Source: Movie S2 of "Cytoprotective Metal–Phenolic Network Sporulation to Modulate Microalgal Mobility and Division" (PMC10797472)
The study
The authors coat single-celled microalgae, mainly Euglena gracilis, with thin shells made of a polyphenol (tannic acid) and metal ions (such as Fe3+), and test how the coating, and treatments meant to act on it, affect the cells. E. gracilis has no cell wall, only a thin, flexible pellicle made of protein strips.

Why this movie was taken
To watch coated cells in real time under acid. The cells are E. gracilis given three coating cycles (Eug@MPN3). The acid strength is not stated for this movie; 10 mM HCl is used elsewhere in the paper. It is a single-panel colour optical microscopy view, with no fluorescent marker described; the cells appear green on a pale background. The shell is only tens of nanometres thick. The printed clock (min:s) runs from about 00:00.21 to 03:31.40; whether zero is the moment of acid addition is not stated. No scale bar is visible in the supplied frames.

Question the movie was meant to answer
What, if anything, happens to the coated cells in acid, how soon, and in how many of them?

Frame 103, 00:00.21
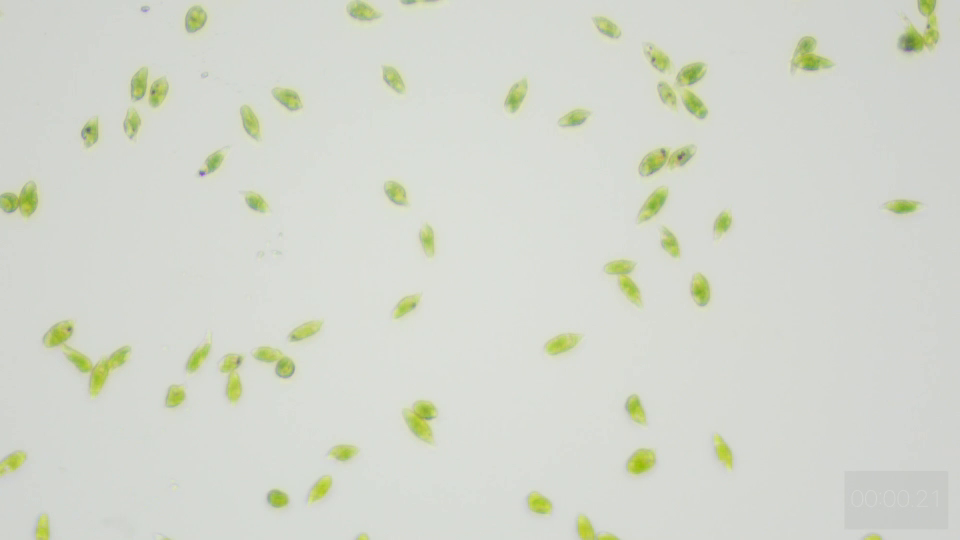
These are single *Euglena gracilis* cells, each wrapped in a tannic acid–metal shell laid down in three cycles. Beneath the shell lies the pellicle, made of interlocking protein strips over microtubules. In other work, sliding between strips lets the cell change shape, while a flagellum emerging from an anterior pocket drives swimming. The shell could restrain both, and could also slow exchange with the medium.

Most of the roughly 65 cells hold a short spindle or oval form, typically about 1.7–1.9 times as long as wide. In the paper's companion movie, uncoated cells are slender rods, typically about 3.7 times as long as wide, and many swim. These coated cells are therefore unusually compact, as a restraining shell or stress from coating would make them. A few are already round, through contraction or an end-on view. Pigment fills their bodies, so the chloroplasts look intact.

Acid tests two things at once: protons compete with metal for the polyphenol's oxygen groups, so the network may loosen, and they challenge the cell's membrane and pH control. Dark spots in some cells are poor markers of coating, because uncoated cells in the companion movie carry them too. One frame cannot show motility, viability or whether acid is present.

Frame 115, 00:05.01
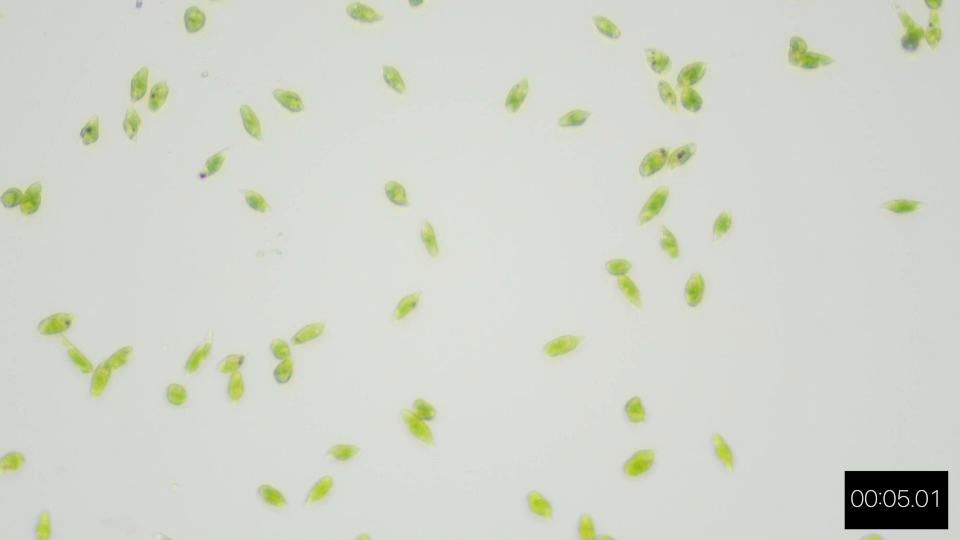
Several of the coated cells, fewer than ten, are changing shape in place, while most keep a fixed length and none swims across the field. The changes run both ways. One cell in the upper-right group and another farther down that side draw in from tapered forms to nearly round ones, while a round cell near the lower edge lengthens into an oval. In the lower-left chain, one cell stretches out a narrow end as its neighbour shifts and turns.

This resembles metaboly, in which pellicle strips slide past one another. The contracting cell lower on the right also grows wider as it shortens, which tipping end-on would not do, so at least some of the rounding is real contraction; tilting could explain other cases. Cells that contract in this way are probably alive, and some of the round profiles were probably contracted rather than dead.

Two-way change within five seconds argues against simple swelling or collapse. The shell must be flexible or incomplete enough to allow it, though it is not resolved. Pigment stays inside the cells, with no sign of widespread lysis.

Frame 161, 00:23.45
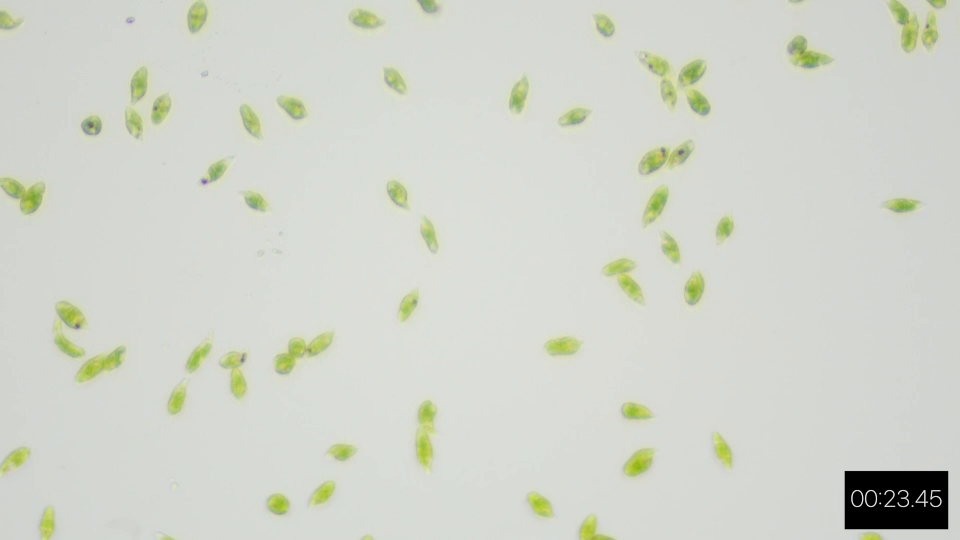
Most coated cells simply hold their length, and only a few keep reshaping in place. Among the isolated cells that can be followed, about one in six changes length noticeably. The round cell beside the lower-left chain becomes a spindle within about nine seconds, and one in the lower right draws out from a ball. One cell near the lower edge goes the other way, shrinking from an oval to a ball by about 18–19 s. A spotted cell in the upper left also turns round, but its width hardly changes and its spot becomes central, so it has probably tipped end-on. No cell grows longer than the ordinary spindles around it.

These changes take seconds, which fits weak metaboly and supports the view that some round cells were contracted rather than dead. In the chain, the narrow-ended cell bends and swings its tip, while a touching pair pivots into line. These cells generate force but make no sustained swim, perhaps because their flagella are hindered, lost or inactive.

Their small range of shapes could reflect a shell that holds the pellicle compact, or low activity. Dark specks persist on several cells, and pigment remains contained.

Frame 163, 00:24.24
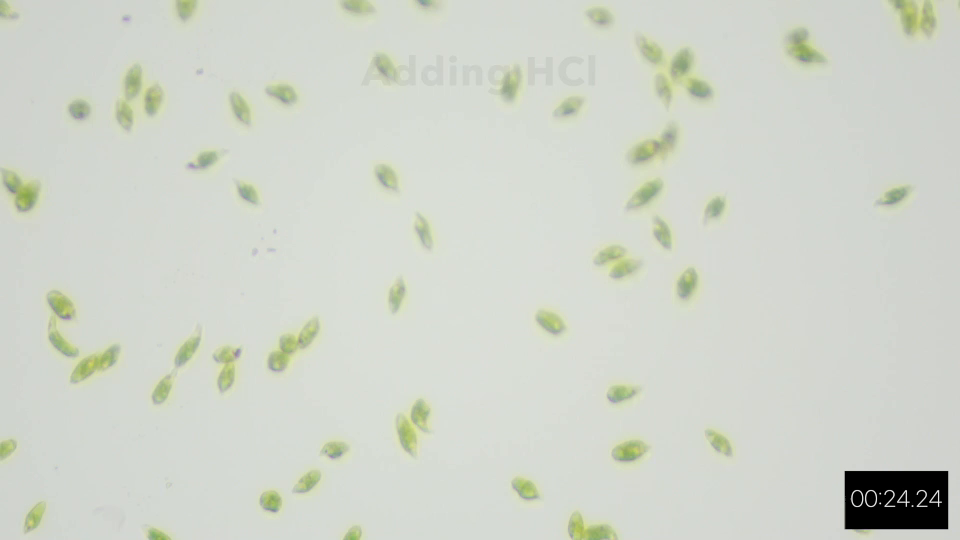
The caption "Adding HCl" begins to appear, and the cells show no clear response yet. The weak reshaping seen so far is therefore the coated cells' baseline: three coating cycles leave the pellicle able to bend and partly extend, though none of these cells swam. Exactly when acid reaches them is not shown.

Within less than a second, the whole field of cells jumps by about a third of a cell length in nearly the same direction, after holding almost still. Several cells also turn, and two touching pairs swing from nearly end-to-end to side by side. So even and sudden a displacement is not swimming. It fits a disturbed or refocused sample as liquid is added, or a break in the footage; a break would mean that the printed clock need not give the true time since acid.

The cells keep their spindle or oval outlines, the few round ones stay round, and pigment remains inside. Their duller look and fainter specks accompany softer focus, so they do not show shell loss or pigment damage.

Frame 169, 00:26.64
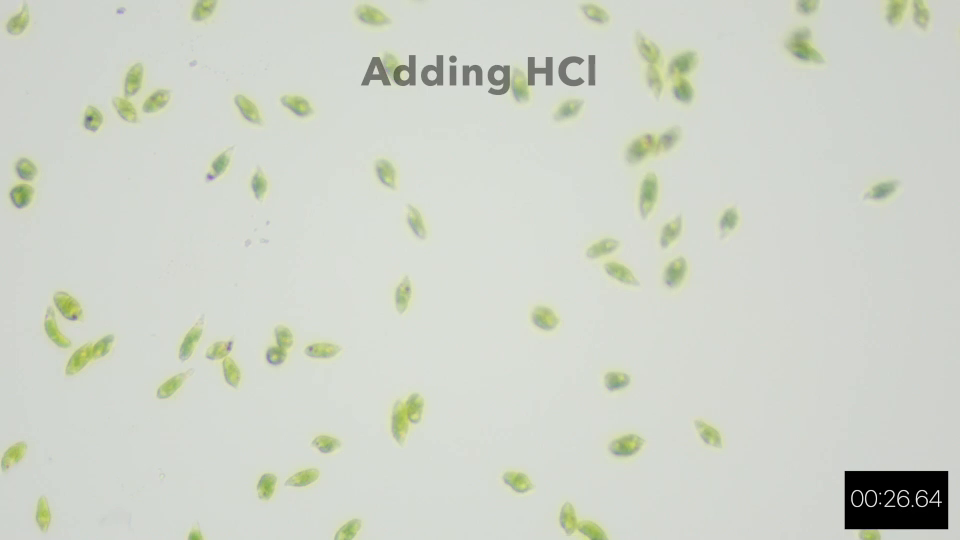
The cells show no population-wide acid response yet; most remain spindle or oval and keep their pigment. A few reshape as they did before the acid: the lone oval near the centre becomes shorter and rounder within about a second, a tapered cell below and to its right turns compact and blunt, and a round cell near the lower edge lengthens slightly. This two-way change still fits metaboly, though tipping in moving fluid could mimic it. At the left edge, an overlapping pair becomes two round profiles, which could be early contraction or end-on views.

Touching cells come apart as well: one swings away from the lower-left trio, and a pair right of centre opens. Together with uneven drift, this suggests weak contacts being pulled by stirred medium rather than swimming.

Dark specks reappear when focus briefly sharpens, supporting the view that their fading was optical, not shell loss. Acid may not yet have reached every cell, so little response so far does not show that the shell protects them.

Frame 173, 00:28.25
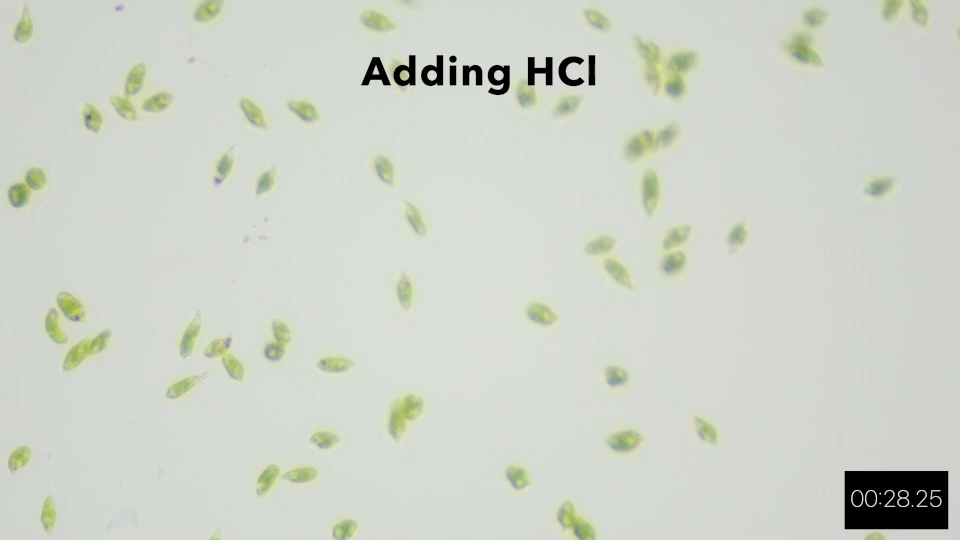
The coated cells still behave much as they did before acid: a few reshape in both directions, with no shared rounding, bursting or pigment loss. The lone oval near the centre, which had just shortened, lengthens again and regains a tapered end within about 1.5 s. Below and to its right, the blunt cell becomes nearly round, as does one at the lower edge, while a short cell nearby draws out into a longer oval. Reversal in a single cell fits ongoing metaboly better than progressive acid damage, though tilting in drifting medium could produce some of these outlines.

The touching pair at the left edge stays round while swinging about each other, which slightly favours contraction over a chance end-on view.

The caption is still fading in over this interval. Acid has probably not yet reached most cells at an effective dose, or their response has a delay; nothing here reveals the shell's state.

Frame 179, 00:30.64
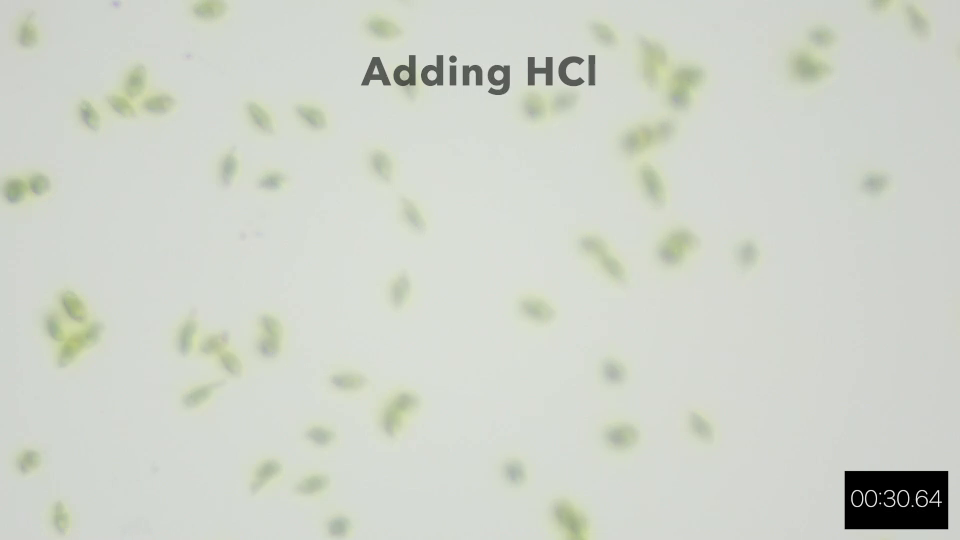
The coated cells show no clear acid response over these 2.4 s: none visibly bursts, and they do not round up together. Most keep a spindle or oval outline and roughly the same neighbours. Near the left edge, the two round cells swing about each other again but stay round, which again favours contraction over a passing end-on view.

A tapered cell in the upper left turns sideways and looks shorter, while two spindles far to the right become blunter. Tilting and worsening focus could explain these changes as well as metaboly. Two neighbouring pairs right of centre draw closer, and one cell left of centre drifts against its neighbours' direction. Uneven flow probably moves them, without indicating new adhesion or swimming.

The cells look paler and their dark specks fade as the whole field defocuses, so neither pigment loss nor shell dissolution can be inferred. Any acid effect remains too small, too delayed or too blurred to detect.

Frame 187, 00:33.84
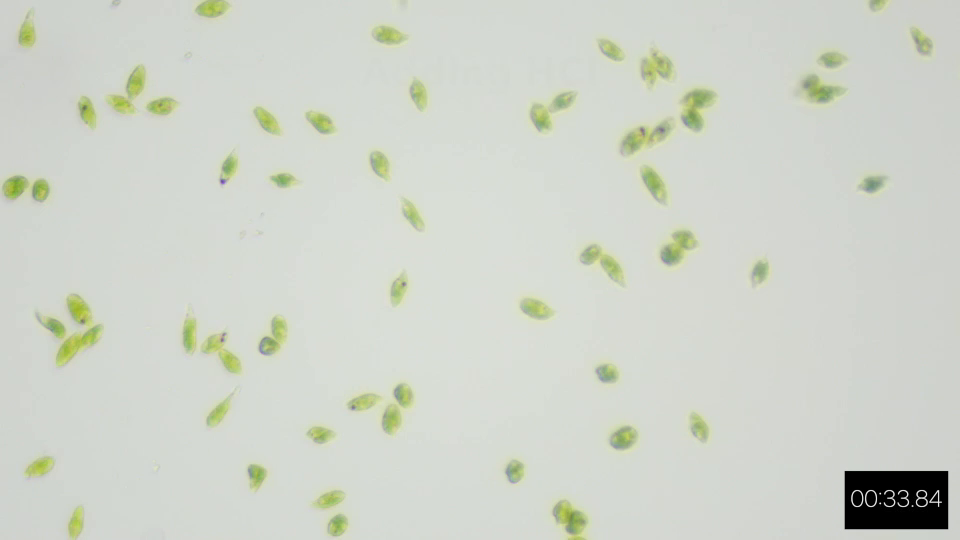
The coated cells remain intact about ten seconds after the caption began to appear, with no shared rounding or bursting. As focus returns, their chloroplast pigment is vivid and contained, confirming that the earlier pallor was optical.

Individual cells are still reshaping. Near the lower edge, left of centre, an elongated cell pulls into a compact body with a short tail, with most of the shortening apparent within about 1.5 s. In the lower-left cluster, one cell now shows a curved, narrow end. Local contraction and bending fit ongoing metaboly, though blur hid part of the second change. Other cells drift or separate slightly, without a clear swim.

Discrete dark specks remain on several cells. Iron(III) and tannic acid do form a dark blue complex in other work (PMC6378047), but uncoated cells in the paper's companion movie also carry dark specks, often near one end. The specks are therefore at least partly the cells' own contents and cannot report whether the shell has dissolved; the thin shell itself remains unresolved.

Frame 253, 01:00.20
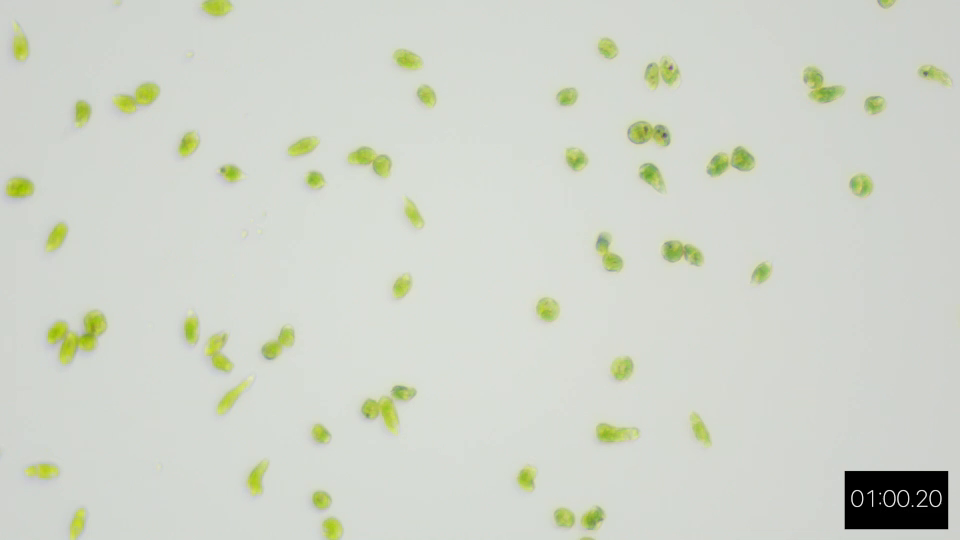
The coated cells have become more contractile, the first plausible acid response. By about 9 s into this interval rounding is spreading, and nearly round cells rise from under a tenth of the outlines before acid to about three in ten by 00:48. The right side leads by several seconds, and the left follows by about 00:51. This is not fixed rounding. Below the speckled pair at upper right, one spindle contracts to a near-ball over about 13 s, then lengthens and regains a tapered end. A partner in a pair right of centre stretches into a narrow rod, then compacts.

An isolated cell near the lower left turns from round to curved and long by about 00:47, back to round, then long again. When stretched it is about a third longer than the typical coated spindle before acid, so it is among the first to leave the compact range of shapes.

Shortening cells also widen, so this is contraction rather than tilting, and such cycling indicates active metaboly in living cells. Acid stress may be stimulating it, or a weakened shell may be restraining the pellicle less; mixing could also contribute. Pigment stays contained, and no cell clearly swims or bursts.

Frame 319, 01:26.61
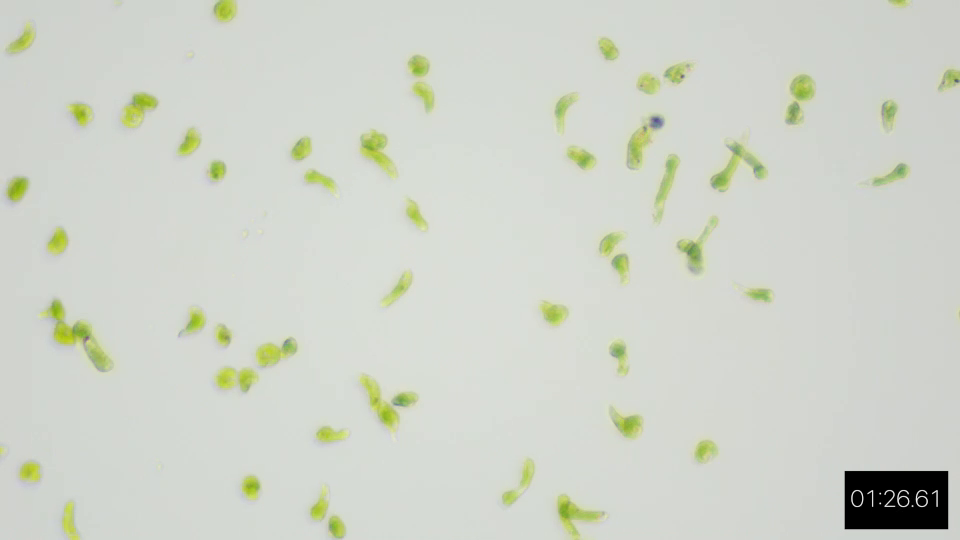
The coated cells have moved into vigorous, repeated metaboly: nearly every isolated cell now cycles in length, against about one in five before the acid. At far right, a round cell stretches into a thin rod by about 01:09, rounds up by 01:13, then lengthens again by 01:22. The cell below the speckled pair alternates between compact and tadpole shapes before becoming a long rod. Bulges with narrow ends suggest uneven pellicle sliding along the body. Cells on the left cycle too; the upper-left pair stretches near 01:22, and the right side is only modestly ahead.

Many cells now extend well beyond any length they reached before the caption. A shell that had held them compact and has loosened would allow this; acid irritation driving stronger pellicle force could also do it, and both may act together.

In the speckled pair, one cell stretches upward on a thin neck, and its spotted head draws into a compact, dark, blurred body by 01:25. The neck still joins it to the pair, so it is a cell end lifted out of focus, not coating coming off. Pigment remains contained and no cell clearly swims.

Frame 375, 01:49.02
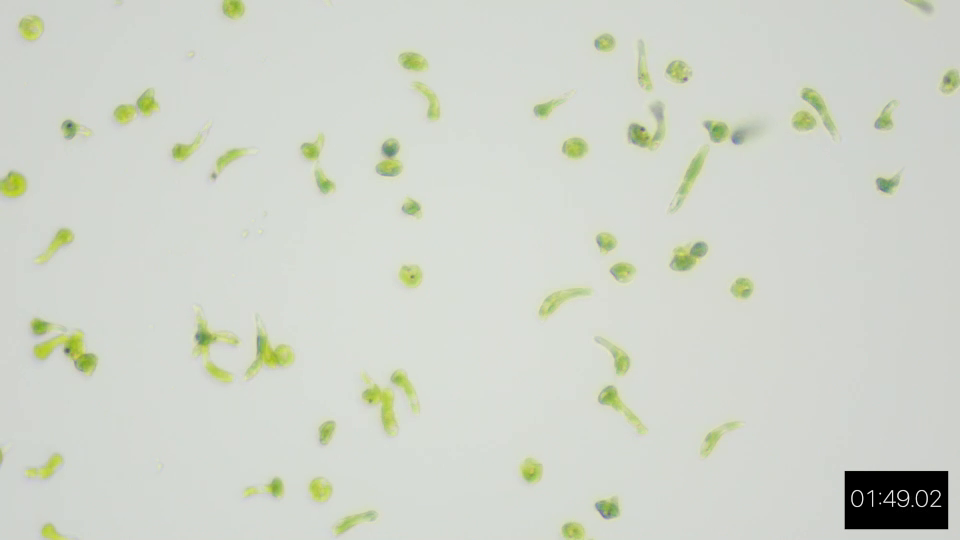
Vigorous metaboly now runs at full amplitude on both sides of the field, and isolated cells typically reach about 1.4–1.5 times their greatest length before acid. The upper-left pair, which had already stretched once near 01:22, extends from compact forms into two long rods by about 01:37, then shortens again by 01:43. The left side's earlier small deficit has gone, which slightly later acid exposure could explain, though flow or chance cannot be excluded.

The cycles repeat in individual cells. The rod below the speckled pair shortens by 01:31, is nearly round at 01:38–01:42, then becomes a long spindle by 01:49. The isolated cell below and right of it rounds, extends by 01:42, then rounds again. As ends narrow, they look pale, probably because chloroplasts are pushed into the bulge. Such reversible work indicates living, energised cells.

The partner in the speckled pair is plainly a cell again, with its spots, and dark, blurred ends come and go elsewhere as cells tilt out of focus. Nothing is seen leaving a cell surface. No clear swimming or lysis appears.

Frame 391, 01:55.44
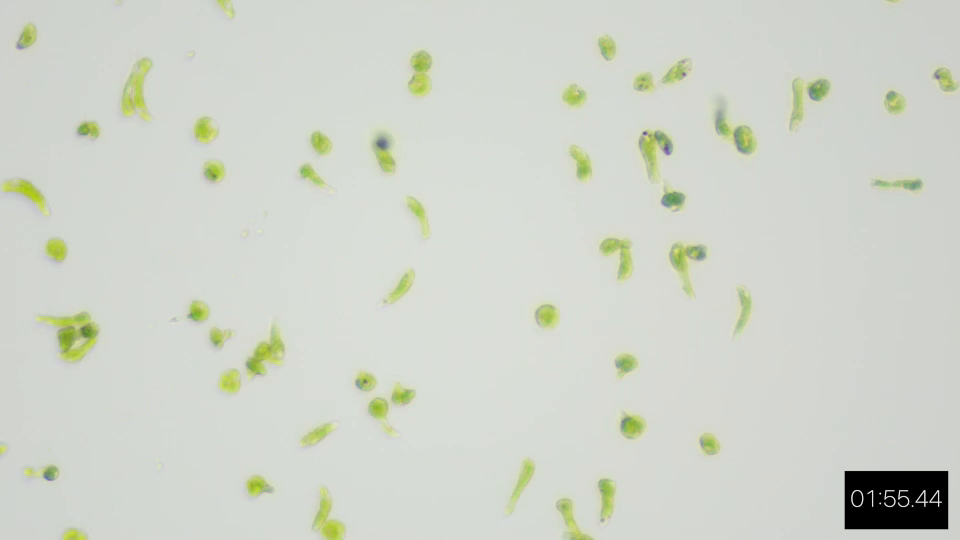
The coated cells keep up vigorous metaboly, and each cell runs on its own timing. The rod below the speckled pair swells at its upper end by about 01:51, gathers its green contents into a bulb with a narrow tail by 01:53, and is compact by 01:55. Contraction therefore starts at one end and draws in the rest, as expected if pellicle strips slide unevenly along the body.

Over the same seconds, a round cell below and to its right lengthens into a curved spindle, while a long curved cell to the left pulls into a ball. The upper-left pair stretches again. Opposite phases in nearby cells argue against flow or uniform swelling and fit internally driven force, perhaps under continuing acid stress.

Dark purple-blue patches stay with the speckled pair as it reshapes. Uncoated cells carry similar spots, so these may be cell contents and say nothing about the shell. Blurred dark material nearby resolves into a cell's out-of-focus end, supporting the tilt explanation. Pigment remains contained, with no clear swimming or lysis.

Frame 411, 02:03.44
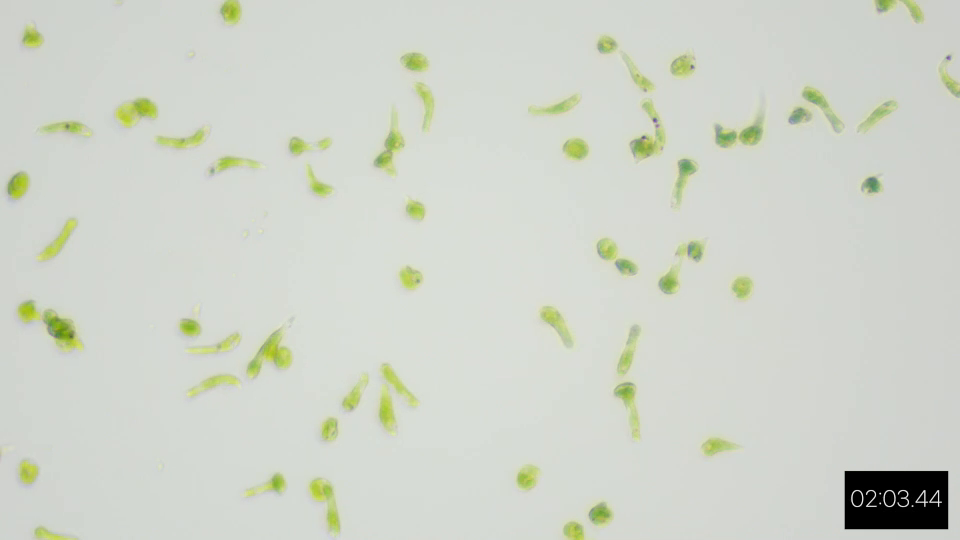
The coated cells continue full metaboly cycles, and the bulge can now be seen changing ends. Below the speckled pair, the compact cell first narrows upward from a lower bulb, becomes a rod by about 02:01, then carries most of its green contents in an upper bulb with the tail below by 02:03. A contraction passing along the pellicle, squeezing chloroplasts and cytoplasm ahead of it, probably drives this.

Contraction takes only seconds: the far-right rod gathers into a bulb at one end and is round by about 02:00, while the curved spindle below the speckled pair becomes a tadpole and then a ball by about 02:02. A neighbouring pair swaps roles, its rod compacting as its round partner lengthens, which again favours internal force over flow.

In the speckled pair, dark spots sit on a pale, narrow neck while the chloroplasts lie in a bulb. The spots are thus not bound to the chloroplasts, but whether they lie inside the cell or on its surface cannot be told. Shedding is not shown. Pigment stays contained, with no clear swimming or lysis.

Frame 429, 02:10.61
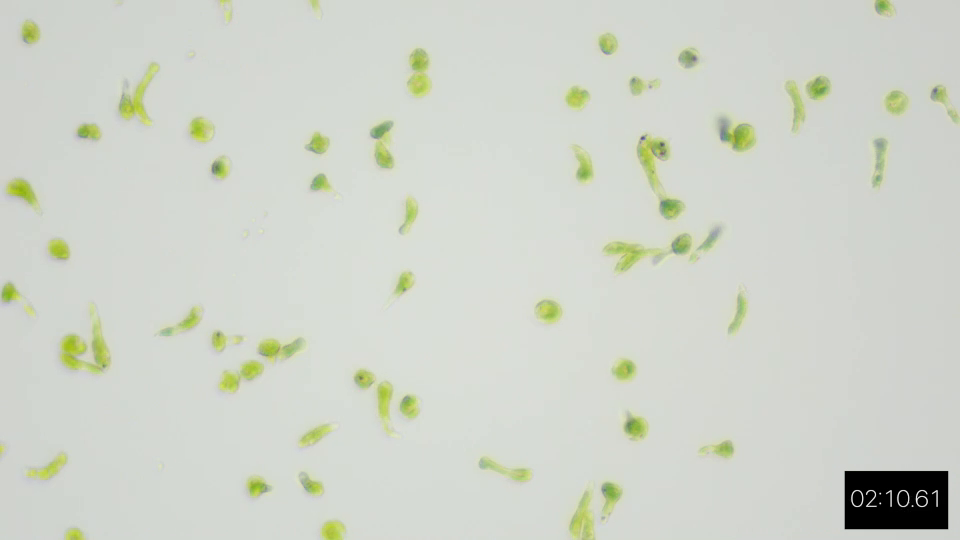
The coated cells are still cycling through full metaboly about 1 min 45 s after the acid caption, with no sign of tiring or locking into one shape. The cell below the speckled pair draws its tail into the upper bulb, becomes broader than long by about 02:07, then relaxes to a ball by 02:09. This completes the end-to-end contraction described before. Lower down, two more elongated cells compact by 02:07. Meanwhile, an isolated round cell grows a tail and becomes a curved spindle, and a nearby round pair tapers, so timing remains individual.

The speckled partners swap roles: the necked cell gathers into an oval while the round one extends into a tadpole, then a long spindle. The necked cell's spots end up in its compact head among the chloroplasts, as they would if they were inclusions carried with the cytoplasm, though spots fixed to the pellicle could be drawn in too. They stay with both cells, and nothing is shed. Pigment remains contained, without clear lysis or swimming.

